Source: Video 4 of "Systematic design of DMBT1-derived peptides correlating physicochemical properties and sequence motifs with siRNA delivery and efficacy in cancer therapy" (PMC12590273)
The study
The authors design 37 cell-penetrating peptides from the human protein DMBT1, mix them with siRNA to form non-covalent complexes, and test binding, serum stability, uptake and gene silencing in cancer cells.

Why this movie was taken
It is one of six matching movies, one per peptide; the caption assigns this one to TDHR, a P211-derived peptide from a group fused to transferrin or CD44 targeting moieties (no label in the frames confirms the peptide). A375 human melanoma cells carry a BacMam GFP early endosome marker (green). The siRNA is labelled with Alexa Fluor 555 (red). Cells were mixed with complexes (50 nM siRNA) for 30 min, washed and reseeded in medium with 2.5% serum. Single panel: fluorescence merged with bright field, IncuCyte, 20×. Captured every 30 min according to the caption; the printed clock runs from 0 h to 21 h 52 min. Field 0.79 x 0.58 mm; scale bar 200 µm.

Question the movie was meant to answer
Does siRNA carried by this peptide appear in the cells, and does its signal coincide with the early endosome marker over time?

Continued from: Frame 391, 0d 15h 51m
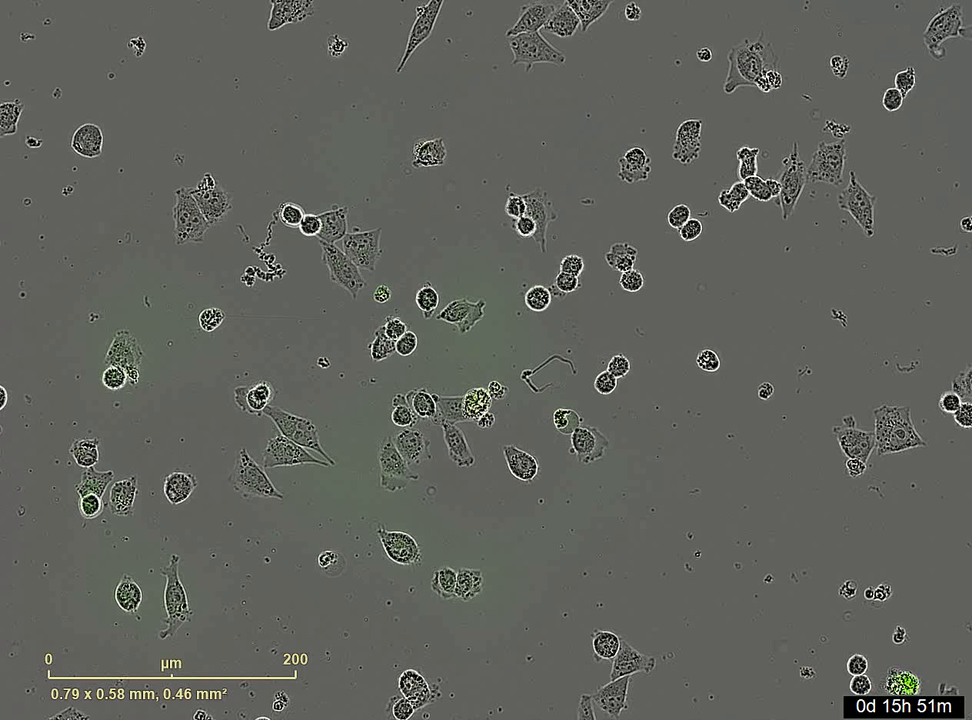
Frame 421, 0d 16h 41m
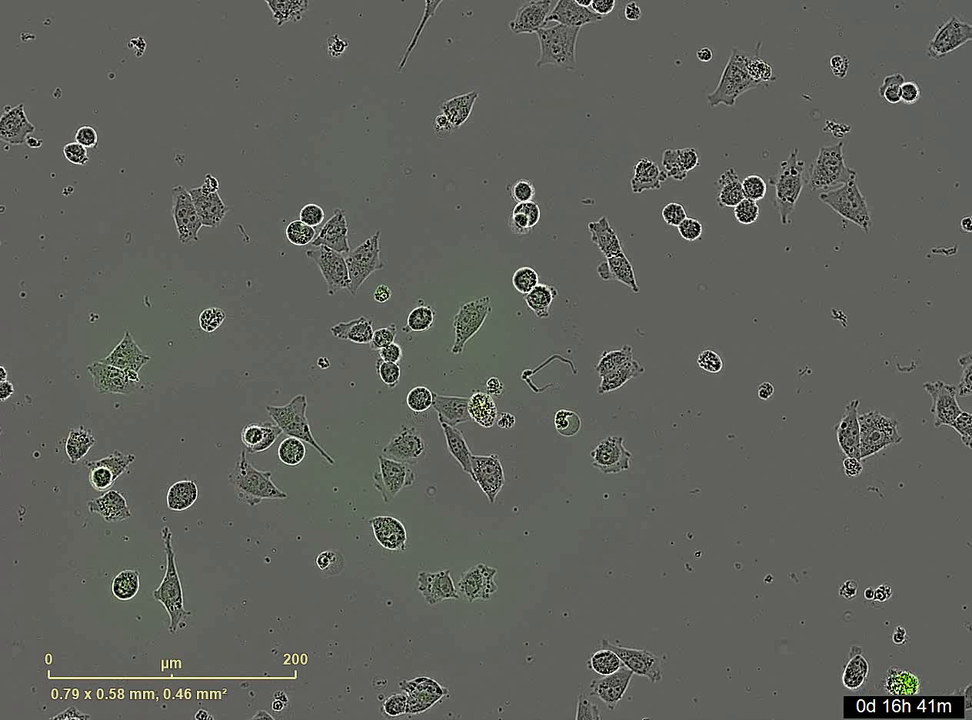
The melanoma cells continue to pass through mitosis at different times. At the upper left, a cell that had rounded by 15 h 51 min has become two smaller spheres, so it probably divided within 50 minutes. A flat cell left of centre has rounded fully, and the flat cell beneath the upper-central round pair also appears to have rounded, probably as adhesions disassembled and the cortex contracted before division. Elsewhere, paired cells below centre have spread and separated. The upper-right cluster now contains two smooth spheres and one ruffled, re-spreading cell, favouring three daughters over blebbing.

Two GFP-positive families can now be told apart at the left. In the upper one, descended from the sphere of 10 h 51 min, the last round daughter has flattened beside its sister. In the lower one, descended from the brightest marked cell, a GFP-positive cell is still round. The marked oval cell at the lower left has become rounder, supporting possible mitotic entry. Most of the beaded string has vanished, so it was more likely loose debris than retraction fibres anchored to the substrate.

Combined signal persists on the granular body. No clear Alexa 555 puncta or individually resolved GFP endosomes appear in healthy cells, so delivery remains unproven.

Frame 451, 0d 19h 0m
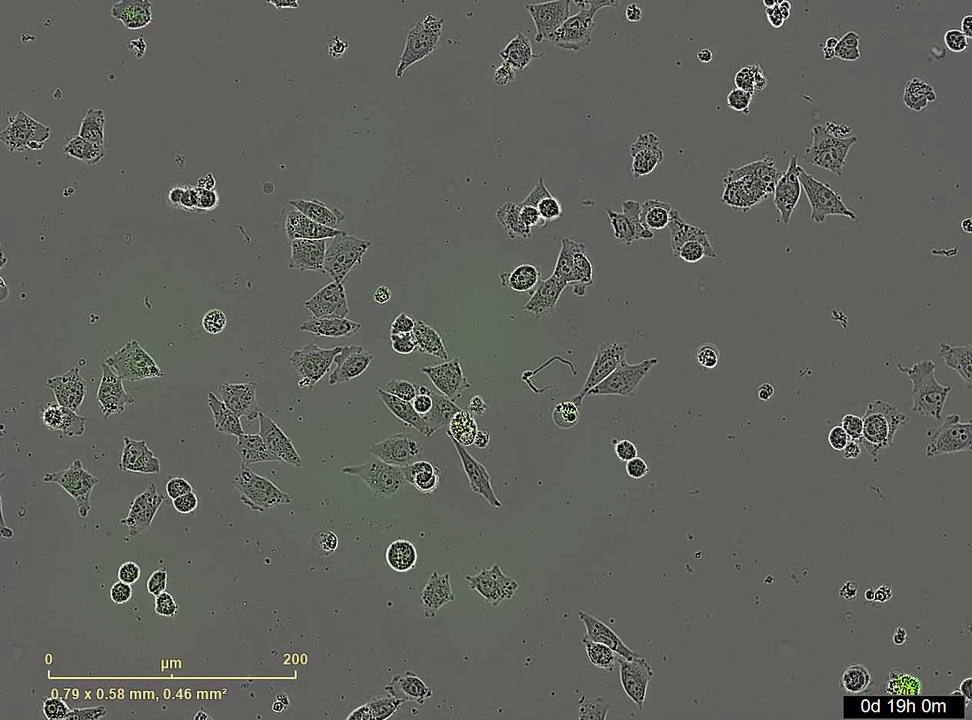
The melanoma cells have moved another cohort through division, and many daughters are now re-forming adhesions. At the lower left, the GFP-positive round cell and its unlabelled-looking, elongated neighbour have both been replaced by touching pairs, supporting the earlier guess that the marked cell was entering mitosis. The neighbour went from fully spread to probable daughters within 2 h 19 min. The round pair in the upper-left group has flattened against its neighbours, and the two round cells left of centre have given way to several spread ones. At the upper right, the spheres have given way to broad, overlapping flat cells, confirming viable daughters; only two outlines are clear, so one may have left or fused back. Nearby, a spread cell carrying granular debris has become two dark round bodies, perhaps another division. Below centre, an oval cell has become a smooth sphere, probably in mitosis. Proliferation and adhesion clearly continue, though without controls a slower cycle cannot be excluded.

In the lower GFP-positive family at the left, the two sisters are now both spread and about 50 µm apart, while the upper pair stays in contact. A strongly GFP-positive cell has entered at the upper edge, and granular GFP shows in more flat cells, consistent with rising marker expression. Combined signal still marks the granular body and the blistered dead cell, while healthy cells show no clear Alexa 555 puncta. Delivery and endosomal overlap remain unproven.

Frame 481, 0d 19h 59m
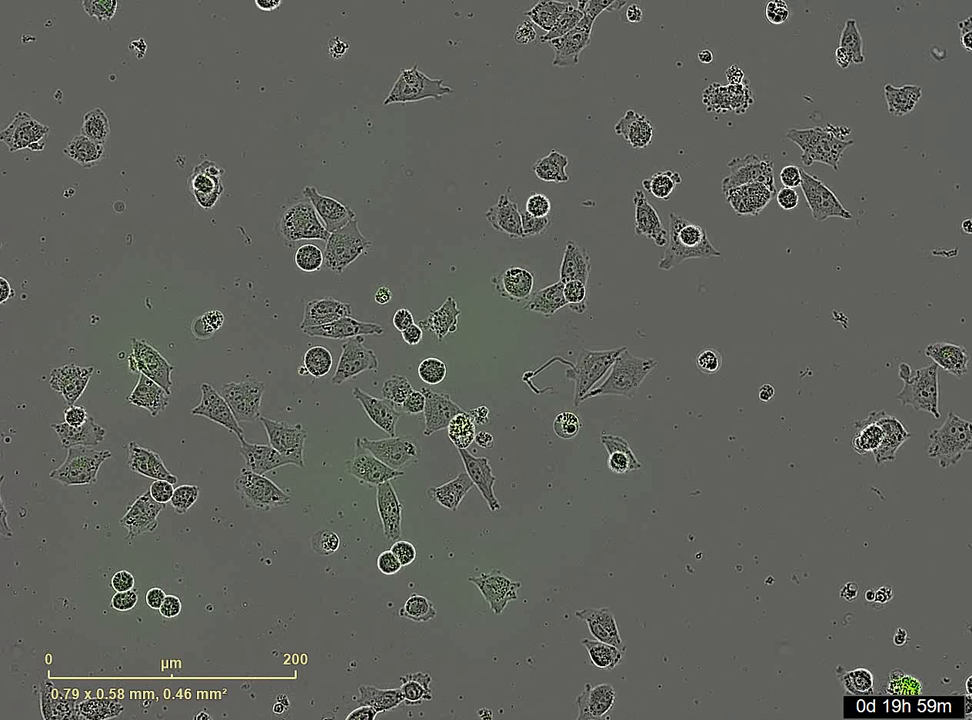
The melanoma cells are still cycling, and some mitoses are quick. The smooth sphere below centre has become two touching round cells, supporting the earlier reading of mitosis. At the upper right, a spindle between spread neighbours has been replaced by a round pair, so it probably rounded and divided within 59 minutes. Two flat cells at the upper left and one near the central cluster have become smooth spheres, probably entering mitosis, while the GFP-positive pair at the lower left and its neighbouring pair have not yet re-spread.

Blebbing needs careful reading here. The two dark bodies near the top right have become a broad body studded with small blebs. It could be apoptotic, but blebs also form in spreading and dividing cells (PMC6391022), so re-spreading daughters are equally possible; the three-cell cluster below remains flat and viable. Death is clearer at the left, where the compact granular body has grown a clear blister. It sits exactly where a cell broke into grape-like blebs at 9 h 51 min and has not re-spread in ten hours, so apoptosis followed by late membrane failure is the simplest history.

The lower GFP-positive sisters remain apart and the upper pair remains in contact, all keeping their marker. At the far right, away from the haze, a living cell shows granular GFP beside its nucleus with a hint of mixed signal, too weak to separate from colour blur. Mixed signal otherwise persists in the granular body and the blistered dead cell; delivery remains unproven.

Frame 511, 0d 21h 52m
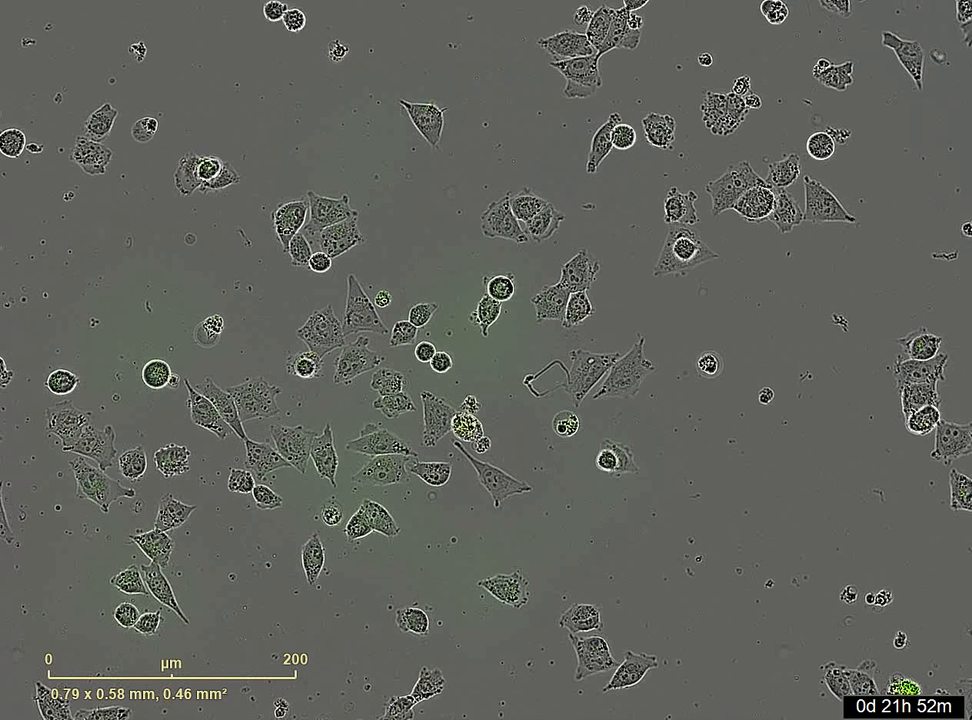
The melanoma cells end the movie still completing divisions and returning to adhesion. The sphere above the central cluster has become a touching pair, so it was mitotic. Round pairs at the upper right and below centre have re-spread into flat cells, and at the lower left one pair has spread while cells beside it remain rounder. The bleb-studded body near the top right has widened but keeps its fringe, leaving slow re-spreading and death both open.

At the left, a GFP-positive cell has rounded into a large sphere. By position it belongs to the upper marked pair, whose parent divided between 10 h 51 min and 12 h 58 min, so only about 9 to 11 hours have passed. That is short for a full cycle, and stress, detachment or mistaken identity must be considered alongside mitosis. The lower GFP-positive sisters remain attached. The blistered cell's clear swelling persists, fitting death.

Granular GFP now stands out in many cells, including living ones at the far right outside the haze, so the marker is expressed widely enough to look for overlap. There the patches beside the nucleus are mainly GFP, with only a trace of mixed signal. Granular mixed signal also edges the other sphere near the cluster, which has become a dense body with a thin skirt; a similarly glowing fragment already touched it, so this is weak evidence for uptake. The granular body keeps its signal. Without clear Alexa 555 puncta over resolved endosomes in healthy cells, this movie alone neither demonstrates nor excludes delivery.

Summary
The peptide is meant to carry siRNA across the membrane of A375 cells, presumably by endocytosis. The siRNA would then have to leave endosomes to reach RISC. The movie, 18 captures 30 to 139 minutes apart, mainly shows the cells recovering, migrating and dividing afterwards.

At 0 h many cells had already spread while others were round or blebbed. Probable divisions appeared by 1 h 6 min and continued to 21 h 52 min. Cells rounded, became touching pairs and re-spread, often within a few hours, and the area covered by cells and debris rose from about 14% to 25%, mostly after 16 h 41 min, although immigration may contribute. Other cells shrank, fragmented or swelled, so death ran alongside proliferation.

Early GFP-channel signal was brightest in granular clumps, but one living cell left of the central cluster held a granular patch beside its nucleus from 36 min. It can be followed as it migrated left, brightened, rounded by 12 h 58 min and became a GFP-positive pair by 14 h 25 min. Distinct GFP patches stayed at about ten or fewer until 12 h 58 min and reached about thirty at the end, probably as BacMam expression built up. Combined GFP and Alexa 555-channel signal stayed mainly on a granular body and a dead cell.

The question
The movie gives no evidence that siRNA reached the cells. No frame shows convincing Alexa 555 puncta inside healthy cells, even in those with clear marker. In all five matching movies with other peptides, about 4 to 21% of the cell area shows Alexa 555 excess at 0 h; by the same measure this movie shows none. TDHR, if the caption's assignment is right, therefore probably delivers or retains far less dye, unless display scaling differed. The mixed signal on the granular body was nearly absent at first and grew from about 4 h to a plateau near 13 h. Dye trapped in dead material or autofluorescence could produce it, and so could the weaker traces beside a dense cell and in marked cells at the far right late in the movie. Coincidence with early endosomes cannot be judged without siRNA signal, and single endosomes are not resolved. Separate channels at matched scaling, untreated and siRNA-only controls, and confocal imaging would be needed.

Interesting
1. Divisions seemed frequent after about 12 h. Reseeding may partly synchronize the cycle, and division would dilute siRNA between daughters. Some looked abnormal: one sphere stayed round for at least three hours from 9 h 51 min, and one large cell became about three bodies by 15 h 51 min that later flattened. I am confident of division but unsure of synchrony, or of any link to treatment. Tracking lineages with FUCCI and a chromatin reporter, against untreated reseeded cells, would test this.

2. Two deaths followed the same course. A shrinking cell right of the central cluster (3 h 20 min) became a persistent ball and grew a clear blister by 9 h 51 min. Another broke into blebs at 9 h 51 min, stayed compact, and blistered by 19 h 59 min. This could be apoptosis passing into secondary necrosis. Death is likely, but its cause is unknown. Annexin V, caspase-3/7 and a membrane-impermeant dye, with peptide-only and no-dye controls, would test it.

3. The large granular body travelled about 130 µm in the first 66 minutes, then stayed with neighbouring cells while its mixed signal grew. It could be a dead cell, or an aggregate acting as a siRNA sink, held by adhesion. I am fairly sure it is attached at times, but engulfment is unproven. Confocal z-stacks with a membrane dye and spectral imaging would distinguish these.

